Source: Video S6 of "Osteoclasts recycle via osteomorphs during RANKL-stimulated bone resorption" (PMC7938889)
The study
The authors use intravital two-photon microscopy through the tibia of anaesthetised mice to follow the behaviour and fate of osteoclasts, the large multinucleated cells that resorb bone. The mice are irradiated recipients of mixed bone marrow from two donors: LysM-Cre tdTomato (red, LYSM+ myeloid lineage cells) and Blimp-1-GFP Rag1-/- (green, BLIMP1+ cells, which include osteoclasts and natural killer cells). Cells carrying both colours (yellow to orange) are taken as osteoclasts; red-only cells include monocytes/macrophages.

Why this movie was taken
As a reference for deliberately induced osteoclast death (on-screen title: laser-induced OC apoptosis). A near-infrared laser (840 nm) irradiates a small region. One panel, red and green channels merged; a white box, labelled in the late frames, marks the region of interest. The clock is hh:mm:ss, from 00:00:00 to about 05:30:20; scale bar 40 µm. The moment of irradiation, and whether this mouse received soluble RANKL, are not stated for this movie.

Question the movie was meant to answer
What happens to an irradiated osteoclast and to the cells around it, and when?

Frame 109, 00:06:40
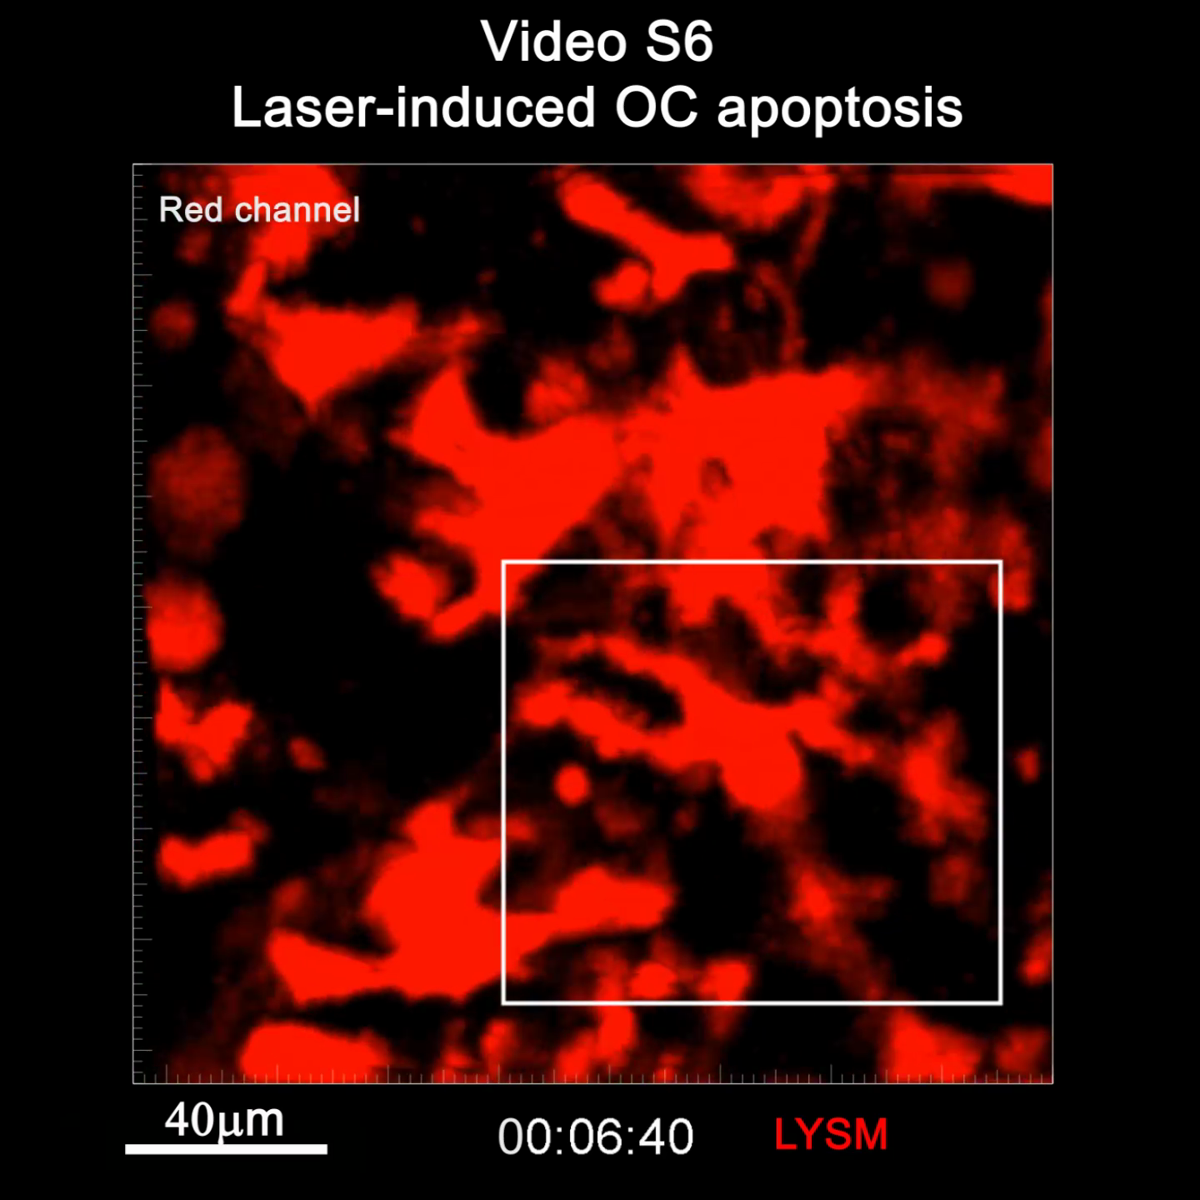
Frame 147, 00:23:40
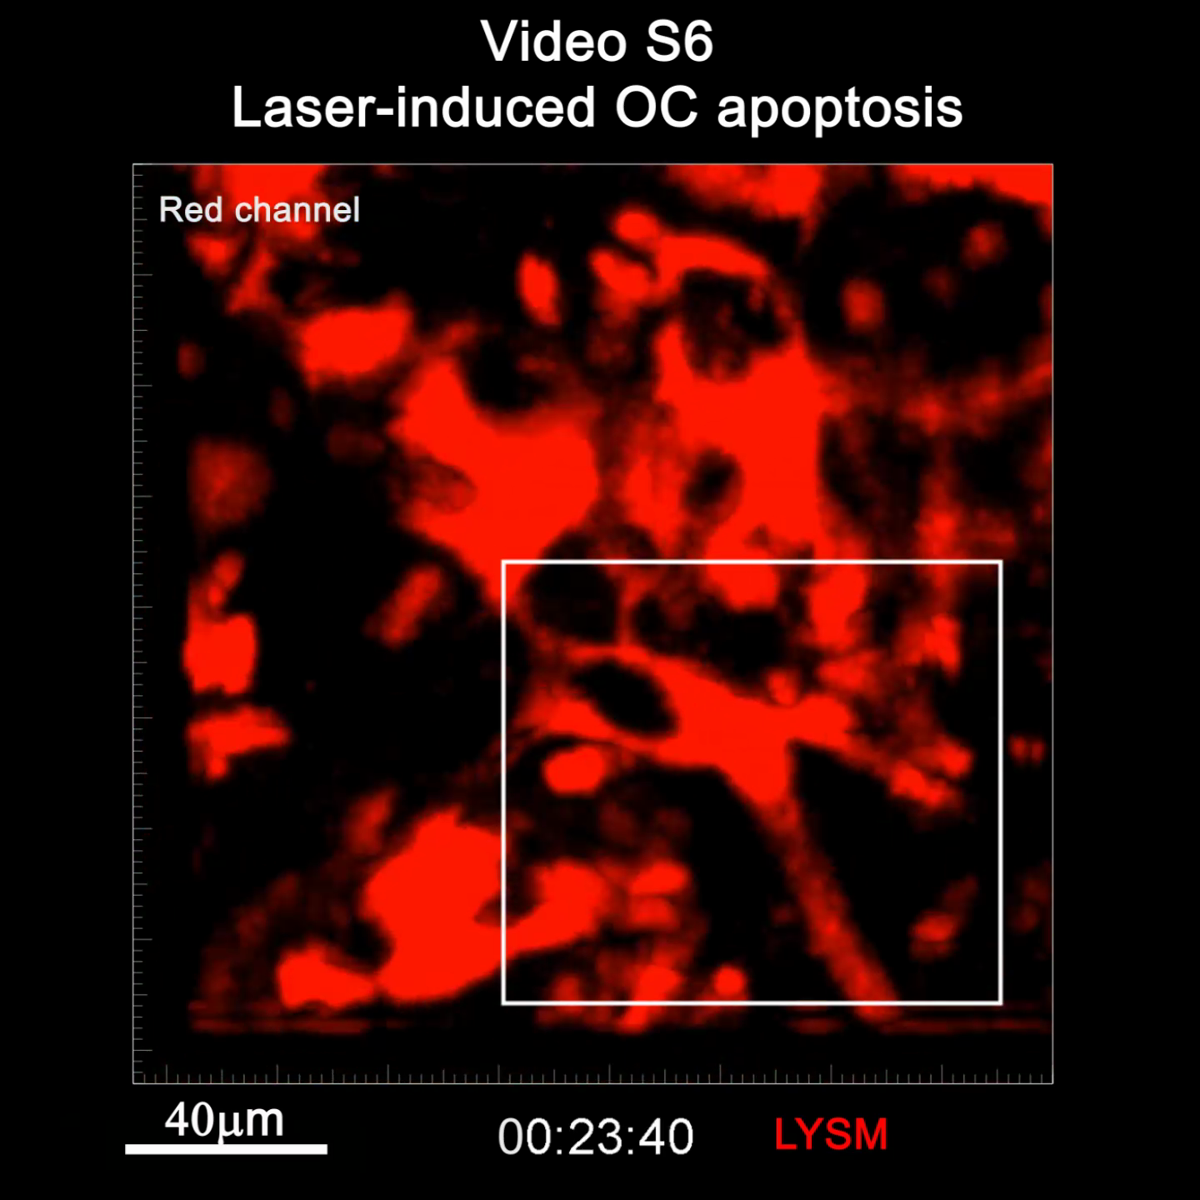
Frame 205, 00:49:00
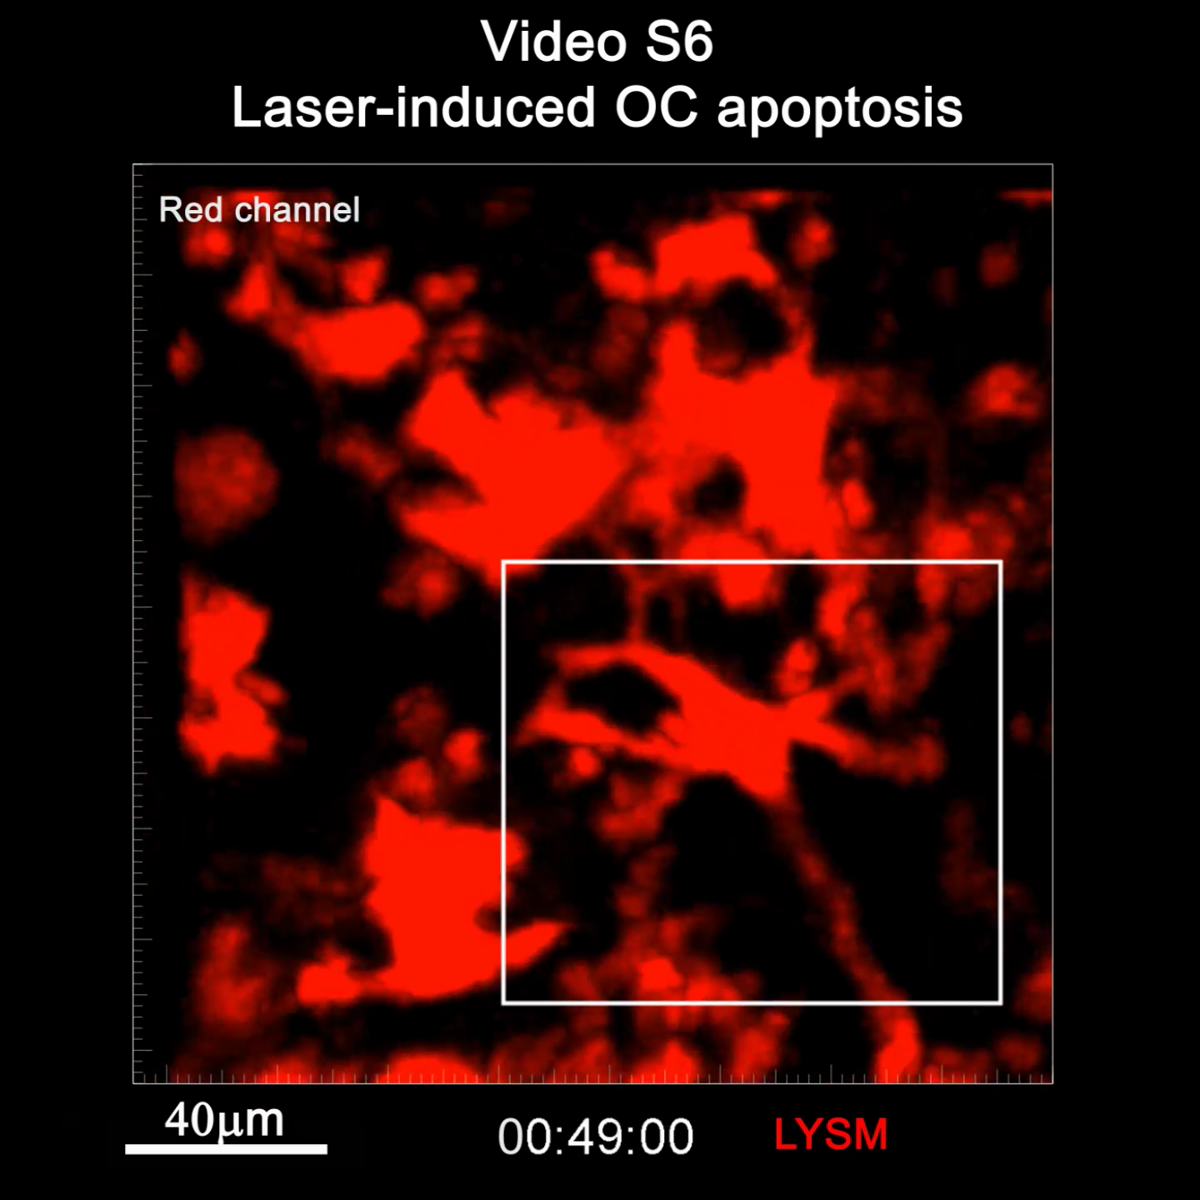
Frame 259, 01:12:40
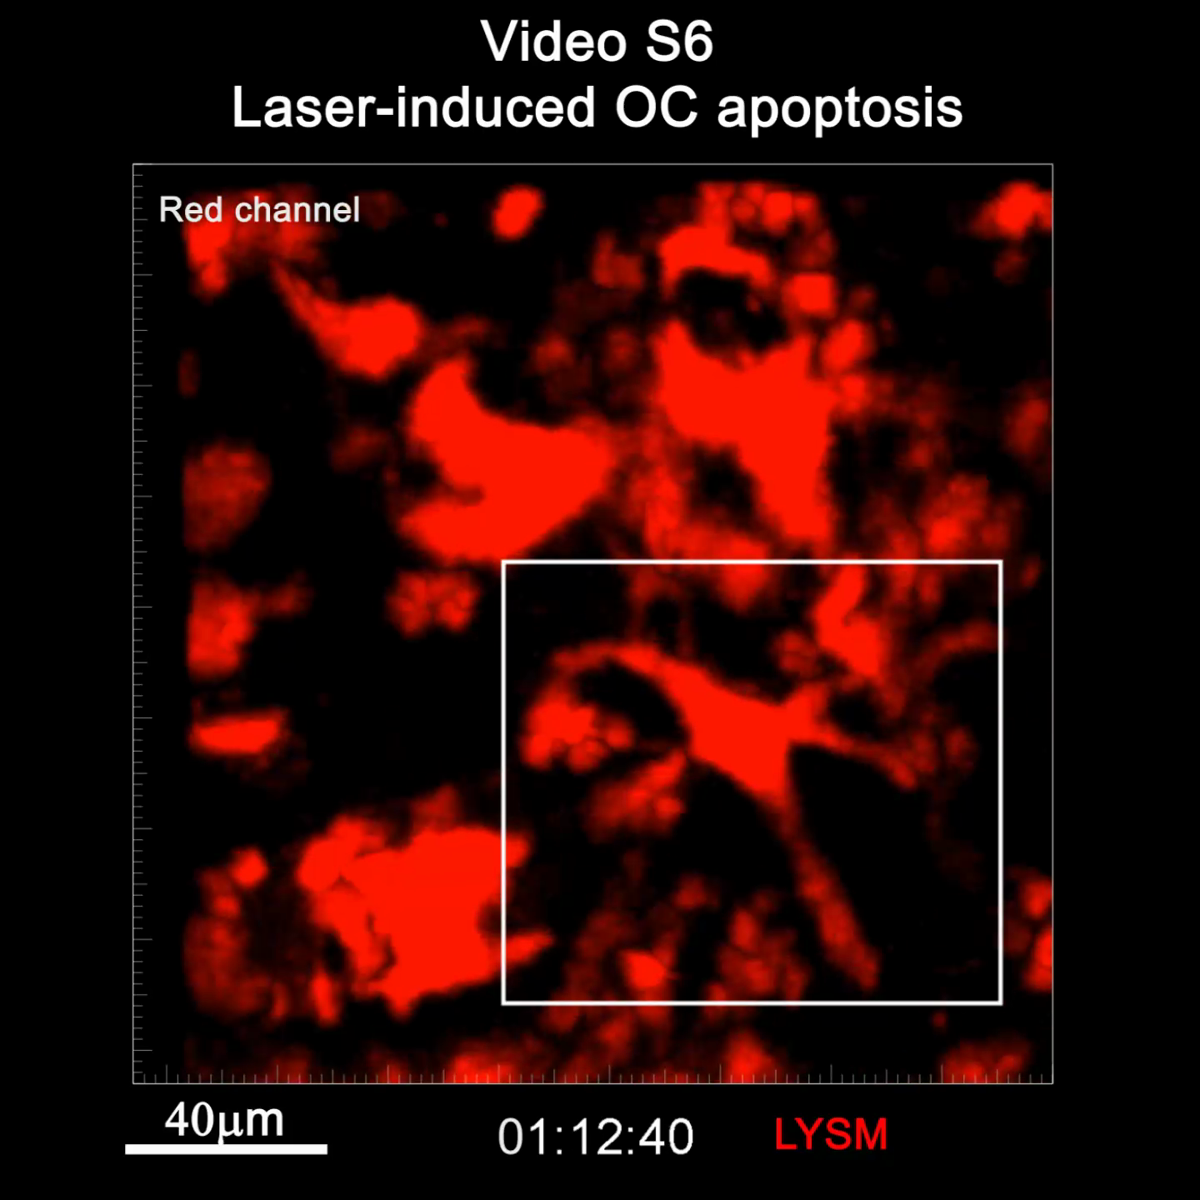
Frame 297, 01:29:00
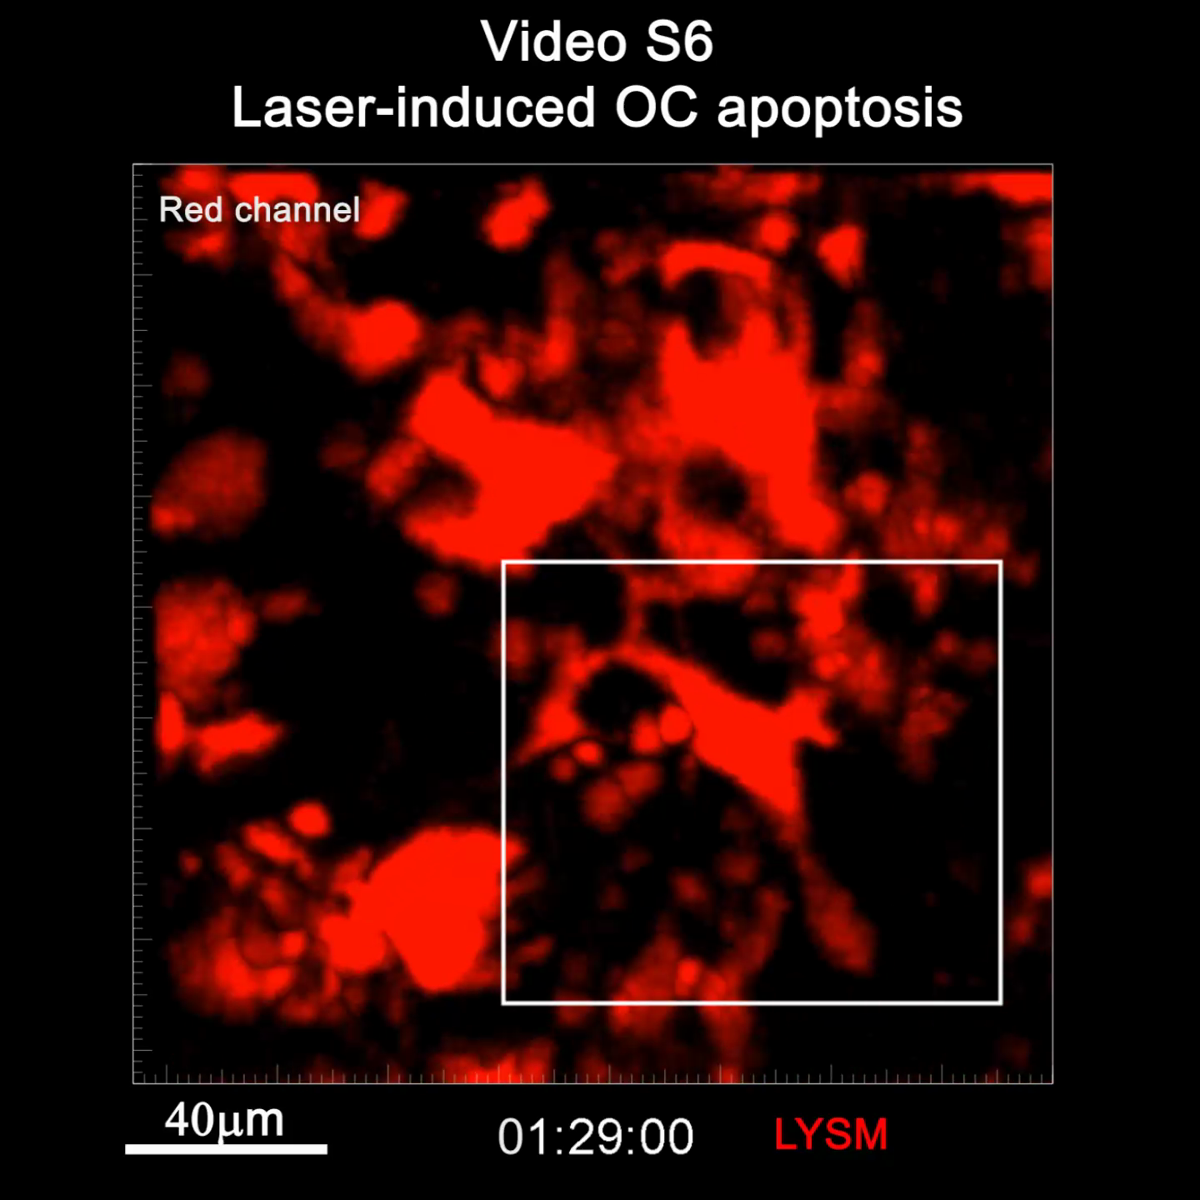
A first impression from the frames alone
The central osteoclast body parts into two lasting bodies outside the irradiated box: possible fission in the apoptosis control. Seen: at 1:40 to 12:20 the two halves form an almost continuous LYSM-bright body. By 22:40 the junction is narrow and dim, and from then on a left and a right body can be followed separately, with only a variable dim bridge between them. Both are still double-positive at 5:30. The separation is visible before the abrupt view change at about 24 min. The earlier notes treat these as two osteoclasts later without explaining how one outline became two. Inference: this could be fission of one osteoclast, separation of two touching osteoclasts, or departure of a LYSM-only cell from between them. The first frame shows a GFP-poor strip between two GFP-richer regions, which favours two cells or an intervening cell. It matters because the movie serves as the contrast to fission, yet a fission-like event may occur beside the target.

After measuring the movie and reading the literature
Two neighbouring bone-eating cells: bright link dims
Beside the laser-targeted bone-resorbing cell, a bright red link between two larger bodies dims within about 22 minutes, but a fainter link lasts about two hours, the bodies do not move apart and similar red areas fade elsewhere, so cell splitting is not shown.

Osteoclasts on living bone touch and interlock, and this movie shows them in clipped red. One outline may therefore contain one cell or several. The first reader saw a broad body above the laser box become two and raised fission. What would settle it (a membrane marker, depth slices, GFP through time) is not in the movie.

Some of it is real. The brightest red path between the halves falls from a median of 250 in the first 12 minutes to 218 by 22.5 minutes, before the abrupt view change. At a high threshold the bodies are distinct in most later frames. Drift is negligible. But they do not part in the stated window. A bridge about 12 um wide remains at low threshold and mostly goes only after about 2:10, with one transient full reconnection at frame 249, and the body centres stay 45-51 um apart.

The dimming is also not peculiar to this junction. Comparable GFP-poor, initially clipped pixels lose saturation in the target box and elsewhere, and after matching for field brightness only the highest-level neck narrows before the break. Against pure fading, the junction dims more than other GFP-poor parts of the same pair (0.46 versus 0.89 still saturated). In steady state, one junction in Video S2 dipped to similar levels in 7 of 26 frames and recovered.

The opening image shows high GFP in both bodies and near-background GFP between them. That favours two neighbours or an intervening LYSM-only cell, but single osteoclasts also have GFP-poor arms. My test for a discrete middle cell failed when it mattered: before the break it was set off from the right body in 0 of 26 frames. It was set off from both bodies in 23 of 26 frames after it. The intervening cell is thus possible, not shown.

Fission remains possible. The authors' fission in Video S5 also keeps a dim bridge when called, and cultured osteoclasts divide through bridges. The lack of movement apart weighs against it. A laser effect is unlikely: Figure 3H/J places ablation near 35 minutes.

Figure 3 follows only the target, and I found no mention of this pair. Most likely these are two neighbouring osteoclasts whose contact becomes resolvable as it dims. It is one ambiguous event, of low interest, and a caution that merged red outlines can imitate fission.

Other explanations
(a) One osteoclast with a thin, GFP-poor waist that thins or fades but does not divide in the stated window: 25%. For: bridge persists to about 2:10; other GFP-poor clipped pixels lose saturation similarly; single cells have GFP-poor arms. Against: junction dims more than the pair's other GFP-poor pixels (0.46 v 0.89).
(b) True fission: 10%. For: two lasting double-positive bodies; in S5 the bridge is still at 121-217 around and after the authors' fission call (about 0:46); in vitro fission passes through bridges. Against: no moving apart, reconnection at frame 249, bridge until about 2:10.
(c) Mainly fading, depth change and clipping, with no biological change: 10%. For: lower area-matched necks unchanged before the break; frame 147 jump. Against: local excess within the pair; high-level neck narrows.
(d) Bystander response to the laser: very unlikely. Fig. 3H/J draws the laser at about 35 min, read by eye, after the junction first dims.

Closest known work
Nearest: PMC7938889 (opened), source paper. Same: in vivo fission/fusion with the same reporters, and extensive osteoclast contacts. Differs: daughters are tracked and motile there; this pair is stationary and untracked.
PMC3349023 (opened): in vitro fission through thin tubular bridges, small mononuclear cell at the break in 98% of separations. Differs: compartments migrate apart; here a broad, already GFP-poor junction dims.
PMC3397214: seen in search only; notes that Pavlos and Ng saw fission in 1-2 h.
Left as new: only this one undescribed neighbouring pair, ambiguous in nature.

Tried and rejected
Discrete intervening cell before 23:40: came out against, 0 of 26 frames set off from the right body. Dimming unique to this junction: not supported against target box and outside pixels. Lower area-matched necks: no narrowing before the break. GFP gap as proof of two cells: not decisive. Drift: rejected. Complete separation by 22:40: rejected. Bystander effect: rejected on timing. Frames 1-93 are one still. The S5 seeds wandered between frames, so that control is approximate.

